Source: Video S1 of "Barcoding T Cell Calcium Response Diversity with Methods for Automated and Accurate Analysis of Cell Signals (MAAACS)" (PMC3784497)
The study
The authors load T cells with a calcium-sensitive dye, film them by confocal microscopy on different stimulating surfaces, and build software (MAAACS) that tracks each cell and extracts its calcium signal over time.

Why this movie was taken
It is the raw input for the software demonstration; later videos show the same recording after filtering, conversion to peaks and tracking. The opening title card says: 3A9 T cells (mouse CD4+ T hybridoma, specific for a hen egg lysozyme peptide, HEL, on MHC II I-Ak) loaded with calcium indicator, upon COS-7 I-Ak HEL stimulation. The COS-7 cells are a monolayer of artificial antigen-presenting cells and are not dye-loaded. The dye is presumably BD PBX, brighter when cytosolic calcium rises. Single panel, arbitrary pseudo-colour, apparently blue (low) to red (high). One confocal plane every 7 s, 300 images; printed clock (min:s) ends at 34:53. Field about 225 µm wide if uncropped; the scale bar is unlabelled, probably 20 µm. No inhibitor is mentioned for this movie.

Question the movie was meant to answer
How do position, shape and calcium signal of individual T cells change over time on antigen-presenting cells?

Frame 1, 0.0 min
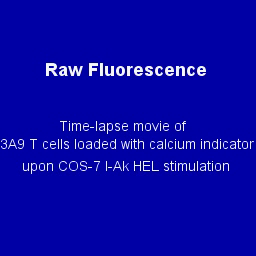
The system is a meeting between two cell types. 3A9 T cells, a mouse CD4+ hybridoma, carry one T cell receptor specific for a hen egg lysozyme peptide on I-Ak, and COS-7 cells display that complex as a monolayer of artificial antigen-presenting cells. In T cells generally, receptor binding activates Lck and ZAP-70, then PLCγ1, whose product IP3 releases calcium from the endoplasmic reticulum. STIM proteins sense the emptied store and open Orai channels in the plasma membrane, so calcium entry sustains the signal. Pumps and mitochondria shape it into a spike, plateau or oscillation, which can drive NFAT into the nucleus and also tells a crawling T cell to slow down and stay on its partner.

Only the T cells carry the indicator, presumably PBX, so brightness should report their cytosolic calcium, though dye loading and the height of a cell relative to the confocal plane also affect it. The unlabelled COS-7 cells will have to be inferred. The experiment asks when each T cell responds, for how long, and how this relates to its movement and shape.

This frame is only the title card, which names the cells and stimulus; no cell is visible, so resting calcium and contact state are still unknown.

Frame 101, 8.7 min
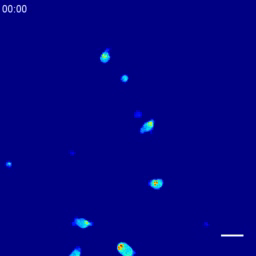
At the start of the recording (the printed clock reads 00:00), the 3A9 cells are already at different stages of engaging the monolayer. Several are elongated or carry a dim, tapering protrusion, as polarised, crawling or spreading T cells do, which suggests that they have already adhered to the unseen COS-7 cells. Others are small, round and fainter, probably cells still settling, with only a cap in the confocal plane, though low dye loading or debris would look similar.

The larger cells share a moderate signal through the cell body, which may be resting calcium or an early response; without a time course the two cannot be separated. Some also hold a concentrated bright patch, at one end in the cell at the lower edge. Free calcium evens out across a T cell within seconds, so this patch probably reflects dye trapped in organelles or a thicker part of the cell, although local calcium release remains possible.

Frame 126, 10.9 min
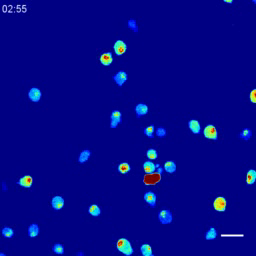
The population is still landing: T cells in the confocal plane rise from about ten to around thirty, many appearing as small dim discs that enlarge, as expected of cells sinking into focus. Early brightening is therefore partly geometric.

One cell gives the first convincing calcium response. Attached since the start, it held a moderate signal for about two and a half minutes, then between 02:27 and 02:41 saturated the display from end to end while staying in place. The moderate level was therefore probably near baseline for this cell. Such an abrupt, cell-wide rise fits receptor-triggered store release followed by Orai entry, though saturation hides its true peak and membrane damage is not yet excluded.

Its neighbours do not follow by 02:55, so each cell appears to be triggered by its own contact. Two cells at the right edge arrived bright and then dimmed, possibly after earlier transients. The lower-edge cell keeps its patch at the same end throughout, favouring trapped dye over local release.

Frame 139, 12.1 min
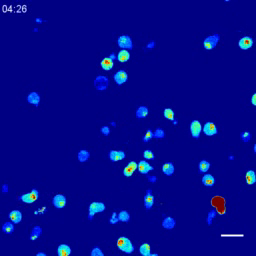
Strong calcium rises keep starting in single T cells, each at its own time, but how they end varies. The cell that saturated first faded between 03:09 and 03:44 and shrank to dim pieces below its earlier level. Two more, one beside the scale bar and one left of centre, saturated for under about half a minute, then left small, faint remnants. Calcium pumps should return a cell to baseline without shrinking it, so these cells probably thinned or moved out of the plane, or ruptured and lost dye. My earlier reading of the first cell as a convincing receptor response is therefore weakened.

The cell above the scale bar is a better candidate: its signal climbed from an intermediate level within about 28 seconds and has stayed near saturation for over a minute, with its body intact and a lobe pushed out. Such a plateau fits sustained Orai entry, although a bleb from damage could look similar. Meanwhile, more cells land, mostly at moderate signal; arrival alone does not trigger an immediate large response.

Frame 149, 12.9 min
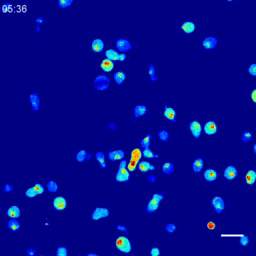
The T cells now show calcium rises that switch off while the cell survives. The round cell at lower left jumped from moderate signal to saturation within 14 seconds, held for at least 35, then fell by 05:36 to slightly above its starting level. Its outline persisted, so this is the clearest reversible transient so far, probably store release with some Orai entry, ended by pumps as entry declined. It stayed round throughout, so a large response need not bring immediate spreading.

The cell above the scale bar also dropped from saturation, to low signal by 05:15, with its body intact. That argues against rupture, and its plateau was a long transient rather than a lasting one. Its lower neighbour, saturated at 04:47, instead shrank to a compact bright remnant, so damage or exit from the plane remains possible there. The small remnant left of centre saturated again at 04:33-04:40 and then dimmed to a faint disc, so it is probably the visible edge of a living, refiring cell rather than debris.

In the central cluster, one cell brightened gradually over about a minute while elongating. Stretching alone should not brighten it, so a slower calcium rise is likely, unless two cells overlap.

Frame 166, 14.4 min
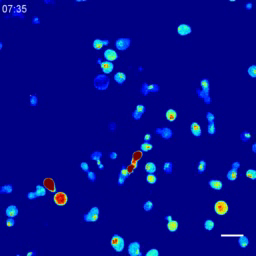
Single T cells now fire repeatedly: calcium rises, is cleared, and can rise again. The cell above the scale bar, low since 05:15, went up again at 06:18-06:25 in the same place, rounding up from a tapered shape and then declining slowly. The round lower-left cell, back to low signal by 05:57, was high again at 07:35, and the compact cell near the scale bar faded, then brightened by 07:00 in nearly the same place, unless a new cell landed there. Continued receptor signalling probably drives these returns.

The faint disc where the left-of-centre remnant had been saturated between 06:18 and 06:25, filled out to a full-sized cell, and was the same faint disc again by 07:35. A cell mostly out of the plane can therefore look large only while its calcium is high, so earlier shrinkage after a peak need not mean rupture.

A low-calcium cell at upper right crawled roughly 40 µm while elongated and had stopped by about 07:00 without a large rise. Free crawling at low calcium and staying put at high calcium fit a calcium stop signal, but this pause shows that calcium is not the only brake. The central response persists with fluctuations, but its narrowing waist suggests possibly two touching cells.

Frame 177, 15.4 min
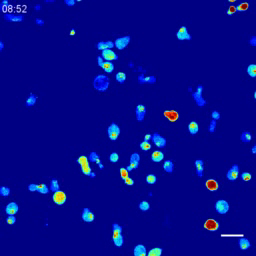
The T cells are now producing distinct calcium patterns against the same monolayer: pulses, repeats and a slowly sagging plateau. One cell at lower right saturated by 07:49, was dim by 08:24 and saturated again in place by 08:52, the two rises starting about 63 seconds apart. The dye cannot tell renewed IP3-driven release from pulses of Orai entry; in Jurkat T cells both oscillate, and entry carries most of the slower repeats (PMC10641176). The round lower-left cell instead stayed high, sinking only slightly, so entry probably still nearly balances the pumps.

The right-of-centre cell brightened gradually, then saturated by 08:24 while extending a short lobe, and was falling by 08:52. A calcium rise can therefore accompany shape change, without showing which drives the other.

Both ends of the hourglass-shaped central responder fell together to moderate signal by 08:24, favouring one constricted cell over the two I suspected. Its lower neighbour rose only afterwards, at 08:52, despite their proximity. Triggering still looks individual, although these frames cannot exclude a delayed influence.

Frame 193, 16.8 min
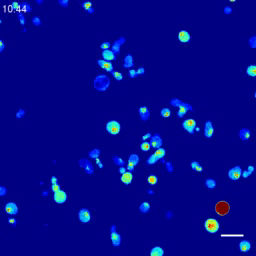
Several T cells now complete a calcium pulse, and the main difference between them is how quickly the signal ends. The cell just above centre saturated by 10:09 and was nearly back to its starting level 14 seconds later, with its patch still at the same end. This looks like store release cleared quickly by pumps, with little sustained entry. The cell left of centre rose as abruptly but declined gradually over more than a minute and ended round, so its Orai entry probably closed down slowly. The round lower-left cell has also lost its plateau.

Shape does not follow calcium in any single way, since the cell near the lower edge pulsed while staying elongated.

The cell above the scale bar on the right climbed gradually, then jumped to saturation by 10:23, as if a small rise reached the threshold for regenerative IP3-receptor release. Near centre, a cell saturated at least 20 seconds after its lower neighbour, and the two appeared to touch. Coupling is possible, but so is coincidence, because other close neighbours stayed low.

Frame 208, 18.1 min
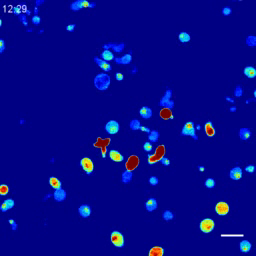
Many more T cells are now responding at once: a single cell was saturated at 10:44, but about a dozen are high or falling from a peak by 12:29. The responses are loosely grouped. Left of centre, two neighbours peaked by 11:40, followed by another two by 12:08-12:29 and the elongated cell right of them at 12:29. They may share an antigen-rich COS-7 cell, or a released signal such as ATP may help, but low cells sit among them and distant cells also fired, so chance remains possible.

Decay again separates the responses. A cell below the upper cluster peaked at 11:19-11:40 and was low by 12:08, whereas the cell above the scale bar held near saturation for over a minute before sagging, suggesting longer Orai entry. Its lower neighbour dipped at 11:40, then partly recovered.

One thin, tailed cell became branched as its calcium rose, although brighter dye may reveal existing protrusions. Another stayed round while saturated.

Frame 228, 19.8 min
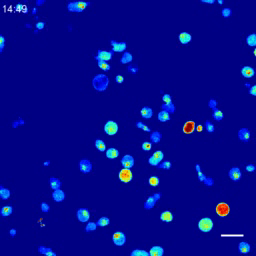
The burst of responses has subsided, leaving about four or five cells high by 14:49, and what continues is repeated firing in individual T cells. The bean-shaped cell right of centre was saturated at 12:50, low by 13:18, saturated again in place by 14:00 and low by 14:49. The lower-edge cell and the round one above the scale bar also fired again. Such minute-scale returns in cells that stay put fit store refilling with continued receptor signalling, rather than new arrivals.

In the touching pair below centre, the lower cell rose by 12:50 while its partner was saturated, but outlasted it by at least 20 seconds. Contact might have influenced the onset, but each cell sets its own decay.

The triangular cell jumped between 14:28 and 14:49 and contracted to a compact oval. Brighter dye would enlarge its apparent outline, so this rounding is real, probably actomyosin contraction or lost adhesion. The small body beside it brightened too, perhaps a lobe connected outside the plane.

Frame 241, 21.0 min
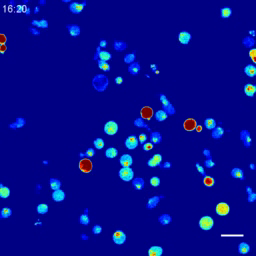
The T cells are separating further into brief firers and sustained responders, which probably differ in how long Orai entry continues. The former triangular cell has stayed saturated for at least 90 seconds while filling out from an oval to a full circle, so contact with the monolayer has probably loosened despite strong signalling. By contrast, a cell near the lower edge went from low signal to saturation and back between 15:17 and 16:06. The bean-shaped cell also fired again by 15:38, with both lobes rising and fading together, again favouring one cell.

Near 16:20, a central cell and one at lower left saturated within the same 14 seconds, about 70 µm apart. Cells between them stayed lower, which argues against a spreading wave and fits independent triggering.

A small, intensely bright body that appeared at 15:52 above centre had broken into pieces by 16:20. It is probably a dying cell or fragment, so its brightness should not be counted as receptor-driven calcium.

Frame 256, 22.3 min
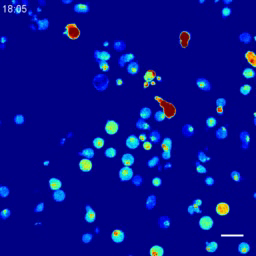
Individual T cells keep cycling through calcium rise and clearance. The upper-left cell saturated by 16:55, was low by 17:30 and had saturated again by 18:05, its two rises about 77 seconds apart, while the lower-left responder rose again by 17:44. Either stores refill or Orai entry restarts in little more than a minute; the dye does not separate them.

The lower cell of the left-hand pair climbed gradually before saturating at 17:30, probably passing a threshold for regenerative IP3-receptor release; its partner rose only modestly.

The former triangular cell declined over roughly a minute, and its small neighbour dimmed in step, strengthening the idea of a connected lobe. Its internal patch outlasted the pulse, as trapped dye would.

Between 17:58 and 18:05, within one 7-second step, the elongated central cell filled with signal, tail included. Its body and a short lobe were already drawn out at low calcium, so this rise did not create its shape.

The pieces above centre, which I called a fragment, now surround a cell-sized body with an uneven signal, so they are more likely blebs of a damaged cell sinking into the plane.

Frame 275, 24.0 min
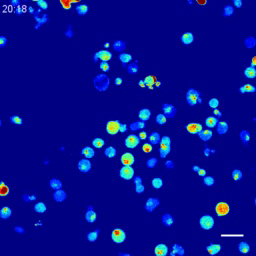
Individual T cells are still alternating between calcium rise and clearance, each on its own timetable. The elongated central cell was saturated at 18:05, low by 18:33, saturated again in place at 19:01 and low by 19:29. That 56-second return, with full clearance between, suggests that little Orai entry persisted between spikes, whatever restarted them. Its tail reappeared with the second spike, so the cell probably kept this shape and the brighter dye revealed it.

Two cells hold their signal longer. The lobed cell right of centre is the former triangular cell firing again: it had returned to low signal, rose between 18:47 and 19:08, stayed near its peak for about half a minute, then sagged slowly and was still elevated at 20:18. Its small neighbour now appears as an attached lobe that rises with it, which supports a connected part of the same cell. The round cell above the scale bar stayed elevated throughout with small fluctuations. Entry probably continues in both, and the second shows that prolonged calcium does not require visible spreading.

The blebbed cell keeps its bright cap and shows no pulse while its small bodies rearrange, strengthening the case for damage over receptor signalling.

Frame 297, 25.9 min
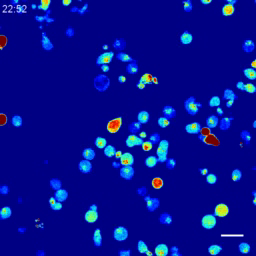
Single T cells keep firing on their own schedules, and one shows how fast the cycle can run. The round cell in the right-hand group was high at 20:46-21:07, low at 21:35, saturated by 21:49-22:10 and low again by 22:52, with about 63 seconds between rises, so it can reset in roughly a minute. The cell near the lower edge stayed saturated from 20:53 to 22:10, suggesting longer Orai entry, then fell by 22:52 below its level before the rise. Its bright patch dimmed along with the cell body but stayed at the same side. Dye trapped where calcium does not change should have kept its extra brightness, so a thicker region, or a dye-containing compartment that follows the cytosol, now fits better.

In the right-hand group, thin, low-signal pieces gathered over two minutes and became a compact, saturated two-lobed body by 22:52. They were probably processes of a live cell that contracted as calcium rose, unless two cells are touching.

The left-of-centre cell instead tapered before its second rise and stayed tapered while high, so high calcium does not always mean rounding.

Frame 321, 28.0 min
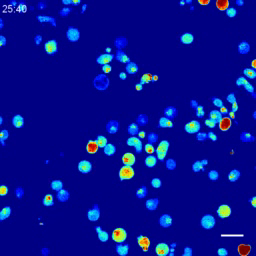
T cells are still firing separately, but they now differ clearly in how fast they reset and how strongly they repeat. Two nearby cells right of centre went from low to saturated between 24:16 and 24:44, and both were clearly falling by 25:12, as expected when pumps clear a brief release. They may share a COS-7 cell or signal, but their low neighbours leave coincidence open. In contrast, the round cell near the lower edge stayed saturated from 23:20 to 24:16 and was still elevated at 25:40, so Orai entry probably continues there. The left-of-centre cell's next rise, at 24:44, stayed below saturation, perhaps because its stores had refilled only partly.

Near the upper left, a tapered, low-calcium cell turned two-lobed and saturated, then rounded up and stayed round as its signal fell, so that shape change outlasts the calcium that may have driven it.

I read the two-lobed body in the right-hand group as one contracting cell; its upper part dimmed by 23:20 while the lower stayed high, which favours two touching cells.

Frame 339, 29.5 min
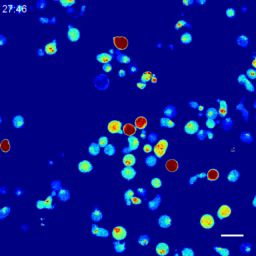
T cells are still firing individually, but a tight central trio gives the strongest hint so far of local influence. The two outer cells rose within the same 7-second step, reaching high signal at 26:29, and the one between them rose slightly by 27:04, then saturated at 27:25. By then the right-hand cell was back at low signal, and it rose again at 27:39 while the left-hand one sagged slowly. They may share an antigen-rich COS-7 cell or a released signal such as ATP, but each sets its own decay and repeat rate. Low, and probably attached, neighbours leave coincidence possible.

The right-hand cell's return about 70 seconds after its first rise, again to high signal, shows that whatever limits refiring recovers within that time. The elongated cell below cycles more slowly, high at 26:01 and only climbing again by 27:46.

A round cell right of centre that had stayed low for minutes also responded, saturating by 27:18, so low signal did not mean unresponsive. The faint disc at the upper cluster saturated at 27:39, but it was not a late starter: it had already fired near 19:15, 21:14 and 23:20, going almost dark in between.

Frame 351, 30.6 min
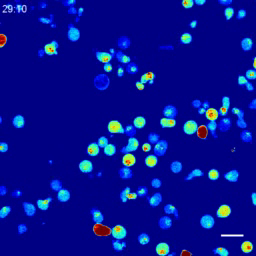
Pumping now stands out: several T cells clear calcium quickly, and one goes clearly below where it started. The round cell below and right of the central trio fell from saturation to near invisibility by 28:35, about a quarter of the signal it had held for minutes before firing, and had recovered by 29:10. In T cells, plasma-membrane calcium pumps change activity with a lag of tens of seconds (PMC3776162), so pumping that outlasts entry could cause such an undershoot. Movement out of the plane could mimic it, since the cell also shifted by about 3 µm.

The trio's right-hand cell, high at 27:46 and dim by 28:14, and a neighbour farther right, low by 28:56, instead returned only to about their own levels before the spike. Both were climbing again by 29:10, so these were completed pulses followed by new rises.

The trio's left-hand cell sags only slowly, so its Orai entry probably continues. The elongated cell below instead collapsed from near saturation to low within 14 seconds, which suggests abrupt loss of entry.

In the right-hand group, one cell rose by 28:42 and another saturated by 29:10, but a cell touching the second hardly changed, which weakens the case for contact-mediated spread.

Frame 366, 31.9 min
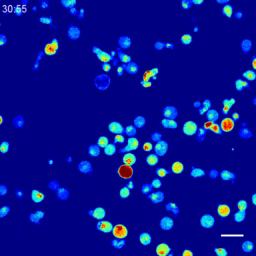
The T cells show shape change running in either direction relative to calcium. A tapered cell at the lower left of the monolayer had drawn its body into a disc by 29:45 at low signal, was still low at 30:06, brightened by 30:13 and saturated at 30:20. Rounding of the body therefore began before the spike rather than because of it, although a short process remained and filled with signal during the spike. In the right-hand group, another cell stretched while saturated, then thinned and dimmed by 30:34, so high calcium did not hold it compact.

Contact again gives mixed evidence. The round cell below the slow-sagging responder in the centre saturated by 30:20, about 35 seconds after that neighbour peaked, but the oblong cell right of centre saturated at 29:24-29:45 while the cell touching it stayed low. Local influence is possible, not general.

Clearance can be abrupt: the round upper-left cell climbed over about half a minute, then fell from saturation to low signal between 30:20 and 30:34. A right-hand cell dropped over the same interval, reached its low level by 30:41, and was high again by 30:55; such a quick rebound suggests that its stores were not fully emptied, or that Orai entry briefly faltered.

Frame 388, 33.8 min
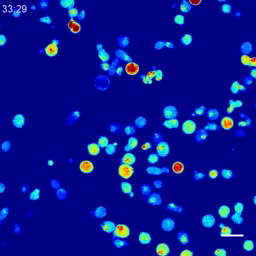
T cells are now showing the difference between oscillation and a single pulse. The round cell left of the central responders peaked at 31:37 and 32:40, about 63 seconds apart, fell to low signal after each, and was climbing again at 33:29, without moving. Repeated calcium entry, release or both could set this rhythm. In contrast, a round lower-centre cell was saturated only around 32:40 and low by 33:01, so Orai entry probably contributed little there. The large central cell declined over more than a minute, dipped at 33:01 and partly recovered, while the T cell touching it changed little, further weakening the case for contact-driven spread.

The round cell right of centre had a smaller rise at 30:55, dimmed deeply in place by 31:37, recovered to a moderate level, then saturated at 33:01. A second dip and recovery without movement favours pump-driven undershoot over loss of the cell from the plane. Its left neighbour lost calcium and lengthened toward it from about 31:37, consistent with release from a calcium stop signal. The lengthening cell's tip came close as the round cell fired, but whether that contact mattered is unknown.

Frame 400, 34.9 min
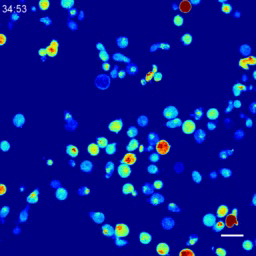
The recording ends with T cells still firing, and deep pump-driven clearance is now better supported. The round cell right of centre fell stepwise after its spike, pausing at a moderate level near 34:00, and was barely visible by 34:39, again well below the level it held before firing. A round right-hand cell faded to near invisibility without moving, though a shift in focal plane remains possible. The round cell left of the central responders peaked near 33:43, a third peak 63 seconds after the second, then declined for 70 seconds without another, so its rhythm ran for three beats and then lapsed.

Above the scale bar, two touching bodies saturated together by 34:18, but only the lower stayed saturated at 34:53. That fits two cells sharing a trigger, or one constricted cell, so coupling stays unproven.

The elongated cell retracted its tip and rounded at low calcium, again separating shape from spiking. Across these 35 minutes, T cells on one monolayer kept individual timetables, which a population average would hide.

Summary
3A9 T cells settle on COS-7 cells presenting HEL peptide. Receptor binding there probably drives IP3-mediated store release, with Orai entry sustaining calcium and pumps restoring it. The indicator reports only the calcium outcome, so these steps are inferred; in Jurkat T cells, pulsing Orai entry itself carries most of the slower oscillations (PMC10641176).

T cells in the plane rose from about ten to thirty within three minutes and kept accumulating. Landing alone did not trigger large responses. Early bright cells that then shrank were ambiguous, but one such remnant refired at 04:33 and 06:25, and by 05:36 a round cell had completed a clear reversible transient. The cell above the scale bar fired again by 06:25. About a dozen cells were high or falling from a peak at 12:29; otherwise activity was asynchronous to 34:53, with roughly 4-12% of tracked cells high, averaged over successive 3.5-minute stretches.

A typical large pulse stayed high for about half a minute. The quickest refirings came 56-77 seconds after the previous rise, most took minutes, and some cells stayed high for minutes, as the round cell above the scale bar often did. These patterns probably reflect different balances of release, entry and pumping.

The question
Partly answered. Calcium is clearest: individual T cells produced pulses, repeats or plateaus on their own timetables. Position is readable too: most responders stayed put, while a low-calcium cell crawled about 40 µm and stopped by 07:00 without a large rise, so low calcium permits crawling but a calcium stop signal is not proved. Shape had no fixed relation to calcium: one cell contracted between 14:28 and 14:49 as calcium rose, another drew its body round by 29:45 before its spike at 30:20, and one lengthened from about 31:37 as its calcium fell.

Display saturation hides peaks, one confocal plane confuses height with signal, touching cells blur identities, and unseen COS-7 cells and the absence of an antigen-free control leave peptide dependence untested.

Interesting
First, the round cell right of centre fell well below its level before firing after each of three rises (28:35, 31:37, 34:39), and a right-hand cell faded similarly. Pumps that stay active after entry stops could explain this. It is not general: across 118 rises, the lowest signal afterwards was typically about 93% of the starting level. Confidence is moderate for these cells; ratiometric z-stacks with plasma-membrane pump inhibition would separate this from focal drift.

Second, the central trio's outer cells fired together at 26:29 and the middle one by 27:25. Coincidence is enough to explain it: neighbours within about 16 µm fired within 42 seconds of each other 11 times, against 8.5 ± 2.6 expected when each cell's firing times are shifted at random. A weak local influence could escape this test. Labelled COS-7 cells and apyrase would test a shared antigen-rich cell or released ATP.

Third, one large T cell-like body beside the upper cluster, present from about 03:51, stayed dim with a brighter rim to the end. It may be a dead or dye-depleted T cell, or a COS-7 cell that took up leaked dye. I am fairly sure it differs from its neighbours but unsure what it is; a viability dye, a T cell marker and terminal ionomycin would tell.

